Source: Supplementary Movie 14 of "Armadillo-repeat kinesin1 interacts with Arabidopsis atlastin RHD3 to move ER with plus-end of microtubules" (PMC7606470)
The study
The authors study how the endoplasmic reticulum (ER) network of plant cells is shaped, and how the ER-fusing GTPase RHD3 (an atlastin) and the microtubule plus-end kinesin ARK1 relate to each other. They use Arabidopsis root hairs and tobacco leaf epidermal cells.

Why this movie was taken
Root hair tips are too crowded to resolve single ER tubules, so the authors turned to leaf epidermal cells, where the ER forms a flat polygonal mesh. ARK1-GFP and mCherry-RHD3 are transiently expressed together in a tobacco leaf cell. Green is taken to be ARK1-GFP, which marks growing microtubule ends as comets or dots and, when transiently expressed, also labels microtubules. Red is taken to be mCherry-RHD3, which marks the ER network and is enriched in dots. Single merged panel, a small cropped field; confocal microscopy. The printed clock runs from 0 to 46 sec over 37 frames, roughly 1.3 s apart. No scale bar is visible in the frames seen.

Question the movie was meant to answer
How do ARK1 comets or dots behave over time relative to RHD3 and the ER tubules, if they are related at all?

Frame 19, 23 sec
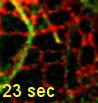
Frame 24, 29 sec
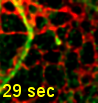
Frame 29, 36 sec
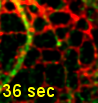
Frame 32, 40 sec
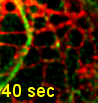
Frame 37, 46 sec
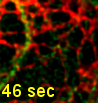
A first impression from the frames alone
ARK1 turns from the stub axis onto the newly joined ER tubule. Frames: at 41-42 s ARK1 gains a tail pointing from the junction toward the long track, and by 44 s it lies as a streak along the tubule beyond, at a steep angle to its earlier axis. A fainter ARK1 arc borders the same corner of the polygon. Inference: the microtubule end may bend and grow along the ER tubule, or ARK1 may spread from the microtubule onto the membrane or RHD3 after the junction forms. The first would mean the ER redirects a microtubule, the reverse of the proposed guidance. ARK1 is fading at this point, so a focus change or an unrelated microtubule remains possible.

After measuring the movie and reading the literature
Motor-protein spot becomes a streak at ER junction
In the one event filmed, after a growing ER tubule reaches its neighbour, the motor-protein spot at its tip changes for about three seconds from a round dot into a dim one-micrometre streak lying roughly along the neighbouring tubule and then fades; why is untested, and it does not show that the ER turned the microtubule.

The cause cannot be tested here: there is no tubulin channel, no z-stack and only one event (1 of 1). Two indirect tests of the idea I first favoured were run and were inconclusive.

What is seen: an ARK1 dot rides the tip of a slowly advancing ER tubule, trailing a faint green line back along the stub. As the tubule meets its neighbour at 37-39 s, the dot tilts and a short arm appears on the side facing the thick green track. At 42-45 s it is a dim streak about 1 um long, roughly 110-120 degrees from the stub's heading. None of 435 random ER positions gave such a signal over four frames. The stricter comparison, with the dot's own halo before contact, also favours a real change but by less: 70.8 against at most 61.1 in 26 overlapping runs. Blurring 30 earlier frames evenly never produced the shape (0 of 30). Bleed-through, splicing and drift do not explain it. The 'arc' is not distinguishable from background filaments.

What is not secure: by eye the streak lies on the joined tubule, but its overlap with ER signal against random placement is marginal (0.045, 0.071 and 0.169 in frames 34-36). Total green near the junction looked constant while the peak halved, but the measurement is too noisy to show that nothing was lost. The stub trail falls in frame 35 and partly returns in frame 36. The thick green track also dims and blurs.

Two explanations are therefore level at about 35% each: local spreading of ARK1 from a lost microtubule end over the junction, or a focus or cell movement with a separate short filament coming into view. Protein binding makes the first possible, but the paper's BiFC figure shows discrete ARK1-RHD3 dots, not streaks. An ER-steered, bending microtubule gets about 12%: the edge's speed is compatible with growth, but no bright tip leads it, it stops, and the turn is very sharp.

The source paper prints these frames in Fig. 9a at 27-28 s. It describes ARK1 staying with the new junction and then disappearing; its kymograph follows the stub axis. The change of axis is visible there but unremarked. The only other leaf movie, an ARM-deletion mutant, is too densely labelled to compare. This is a small, unrepeated detail of a published example; what is left as new is a shape change in one event, without a shown cause.

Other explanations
1. Focus or cell movement, with a short separate filament near the tubule becoming visible: about 35%. For: lower green track falls 172 to 89 in f33-35; other short filaments of similar peak appear in the field; ER alignment is weak. Against: red p95 unchanged; blur alone gives the shape in 0 of 30 frames; no longer filament seen continuing from it in Supplementary Fig. 5 (low resolution).
2. Microtubule end bends onto the ER tubule and grows along it: about 12%. For: left edge moves about 4 px in 2.6 s, roughly 0.12-0.14 um/s, compatible with the paper's 0.099 +/- 0.027. Against: no bright leading comet, brightest point stays at the junction in f34, no advance in f36-37; a >110 deg turn in under 0.5 um is unlikely for a stiff microtubule (inference). No tubulin test possible.
3. Shrinkage, buckling or sideways dragging of the tip by the moving junction: about 13%. For: blob already tilts to 68-76 deg in f30-31. Against: does not by itself explain a 1-um streak.
4. Noise or processing (deconvolution) artefact: about 5%. Against: a check comet-matched run and far-tail test; for: the margin over the comet-matched run is small (70.8 against 61.1) and the data are deconvolved.

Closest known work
Nearest: PMC7606470, the source (opened). Same event and frames, with ARK1 retained at the new junction and then lost. What is left: only the unremarked change of shape and axis during that loss, in 1 event.
PMC7090928 (opened, keyword passages): membrane tubes pulled by growing microtubule ends in vitro; deformations retract on depolymerisation or detachment. Same: membrane-tip coupling and its loss. Different: EB3 with a STIM1-type motif, no junction; the passages read do not describe tip signal spreading along a second tubule.
PMC3871054 (opened by keyword, no matches): not informative here; ark1 root-hair genetics by its abstract.
PMC6933510, PMC8355327 (search openings only, not opened): animal ER-microtubule and ER-network work.
Nine searches returned no match in titles or abstracts, which is weak evidence of absence.

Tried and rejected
Bleed-through (rejected: green nearly flat across red bins). Splice, drift, saturation of green at the streak (rejected). Isotropic blur alone (0 of 30 frames reproduce the shape). Noise (0 of 435 random positions; smaller margin in the comet-matched test, 70.8 against 61.1).
Withdrawn from my own earlier reading: conservation of total green as evidence (empty-box SD 846); firm alignment with the ER (p 0.045, 0.071, 0.169); clean loss of the stub trail (55 in f36); the arc.
Speed does not exclude microtubule growth. Movie 15 was uninformative. No long separate microtubule found in Supplementary Fig. 5, at low resolution.

